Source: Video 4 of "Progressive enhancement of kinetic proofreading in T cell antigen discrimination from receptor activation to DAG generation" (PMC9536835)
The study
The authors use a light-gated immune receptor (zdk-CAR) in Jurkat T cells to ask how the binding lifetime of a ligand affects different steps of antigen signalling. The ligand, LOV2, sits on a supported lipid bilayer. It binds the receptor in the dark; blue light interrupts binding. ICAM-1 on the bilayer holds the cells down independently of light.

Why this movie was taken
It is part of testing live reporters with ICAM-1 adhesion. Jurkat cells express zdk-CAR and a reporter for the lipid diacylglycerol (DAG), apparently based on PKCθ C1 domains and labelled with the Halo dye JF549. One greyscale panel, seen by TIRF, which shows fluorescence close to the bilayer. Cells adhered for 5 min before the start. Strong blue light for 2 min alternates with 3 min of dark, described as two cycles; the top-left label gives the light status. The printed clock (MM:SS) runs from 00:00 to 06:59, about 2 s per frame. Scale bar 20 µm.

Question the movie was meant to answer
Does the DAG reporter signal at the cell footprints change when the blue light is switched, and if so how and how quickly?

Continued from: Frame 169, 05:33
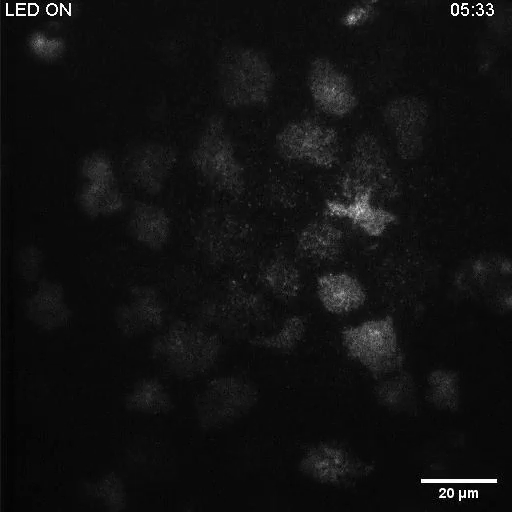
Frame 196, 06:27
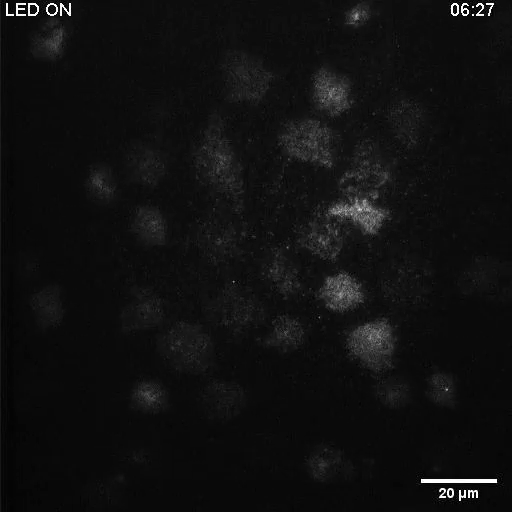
The cells stay in the low-DAG state to about 86–88 s after blue light returned. With little PLCγ1 output and most DAG consumed, C1 reporter drifts down only slightly in most footprints, and no new DAG foci spread through the population as they did in the dark. The cell below the merged pair and the lower bright cell remain even and moderately bright, probably from cytosolic reporter near the membrane. Some slow loss could be bleaching.

What changes now is mostly contact. The left-hand bright footprint, late to dim in both light periods, shrinks from two lobes to a small spot, losing more than half its area by about 06:00; the bottom cell loses its fringe and dims gradually until about 06:10, and the far-right pair's last spots fade by about 05:51. ICAM-1 probably holds these cells less firmly without receptor-driven actin. The lower bright cell rounds off its corners, suggesting relaxation.

Ruffling persists without a DAG rise: the merged pair's arm thins by 06:09, then thickens, while its dim upper neighbour forms ring-like folds, probably lifting membrane.

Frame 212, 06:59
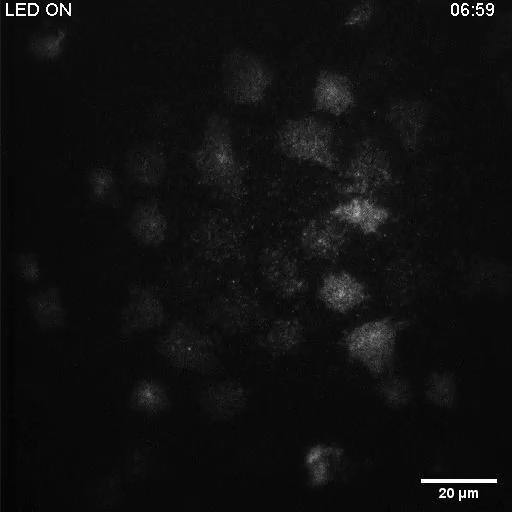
The cells end the movie still in the low-DAG state, about 2 min after blue light returned: most footprints keep dim, even C1 reporter with no spreading foci, as expected while receptors stay unbound and PLCγ1 output is low.

Two cells depart from this, and both did so in the first light period. The bottom cell brightens from about 06:37 and by 06:49 has condensed into a compact, patchy footprint, so re-pressing of a loosely held cell is likely; the small lower-left cell brightens briefly, peaking around 06:37, more weakly than before. Light-independent DAG bursts are possible in either. The lower bright cell extends a thin projection from about 06:43 and turns angular without a clear signal rise, so the relaxation I suggested was premature; actin remains active without much DAG. The merged pair's arm shortens, and a faint left-margin footprint appears from about 06:49.

Overall, DAG fell within tens of seconds of light, twice and with nearly the same time course, and rose after a lag in darkness. Only one dark period was recorded, so repeat recovery is untested.

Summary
These Jurkat cells carry a receptor, zdk-CAR, that LOV2 on the bilayer can engage only in the dark. In T cells generally, engagement leads through Lck, ZAP-70 and LAT to PLCγ1, which makes DAG; C1 domains then hold the reporter at the membrane until DAG is consumed. ICAM-1 probably keeps the cells down when LOV2 lets go.

Under blue light, which had probably only just come on, C1 reporter held for about 5 s, fell mostly within about 30–35 s, and stayed low in most cells to 02:17. The light went off between 01:59 and 02:01. DAG signal rose in about half of the cells by 02:35 and in nearly all by 03:03, reached about nine tenths of its plateau by 03:15, with a few stragglers to 03:33, then held while individual foci came and went. Light returned between 04:59 and 05:01; most cells began losing signal by about 05:05–05:09, levelled off by about 05:27 and were still low at 06:59. Some cells also spread in darkness and shrank in light.

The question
Yes: reporter at the footprints falls in blue light and rises in darkness. After light, signal holds about 5 s, is half gone by about 13–15 s and has levelled off by about 30 s (05:03 to 05:33). The first light period follows nearly the same course from 00:00. The rise is slower and staggered: it starts about 20–35 s into darkness in early cells and up to about 80 s in late ones, with the whole field half-way at about 47 s (02:17 to 03:33). Recovery to about nine tenths of the starting signal, and a fall that starts after a lag, rule out bleaching as the main cause. In earlier work with this receptor, DAG did not respond to blue light when LOV2 was left out (PMC6488292).

The movie answers direction and timing clearly for the population. It shows one dark period and two light periods. Saturation and changing contact prevent it from measuring DAG alone; a membrane or cytosolic control would be needed.

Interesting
1. DAG reporter forms foci at cell edges, most lasting about 20–40 s and one over a minute (two-lobed cell, 03:33–04:17 and 04:33–04:59; small upper cell, 03:15–04:03; small lower-right cell from 03:51). PLCγ1 may fire in local bursts, or ruffles may press closer; earlier work with this receptor found DAG roughly diffuse (PMC6488292). Fairly sure the foci are real; cause uncertain. Test with a second membrane dye and simultaneous imaging of LAT or PLCγ1.

2. Some footprints spread in darkness and shrink in light despite ICAM-1. The bottom and upper-left cells grow three- to four-fold in area after 02:17 and shrink back by 06:59; others change little. Receptor signalling may support actin-driven contact, though dimming can make edges seem to retreat. Fairly sure for these cells. Test with interference reflection microscopy, actin imaging, and Arp2/3 or PLCγ inhibition.

3. Cells switch off nearly together but switch on over more than a minute. Part of the delay is receptor loading: in the companion movies, with other cells, LOV2 and ZAP-70 reach half of their end-of-dark level only about 85–100 s into darkness, when DAG here is already on its plateau, so DAG may saturate at partial occupancy. One upper-left cell was slow to lose signal in both light periods (about 38 s to half). Fairly sure of the asymmetry; the explanation is a guess. Test by imaging LOV2 and DAG in the same cell across repeated cycles.

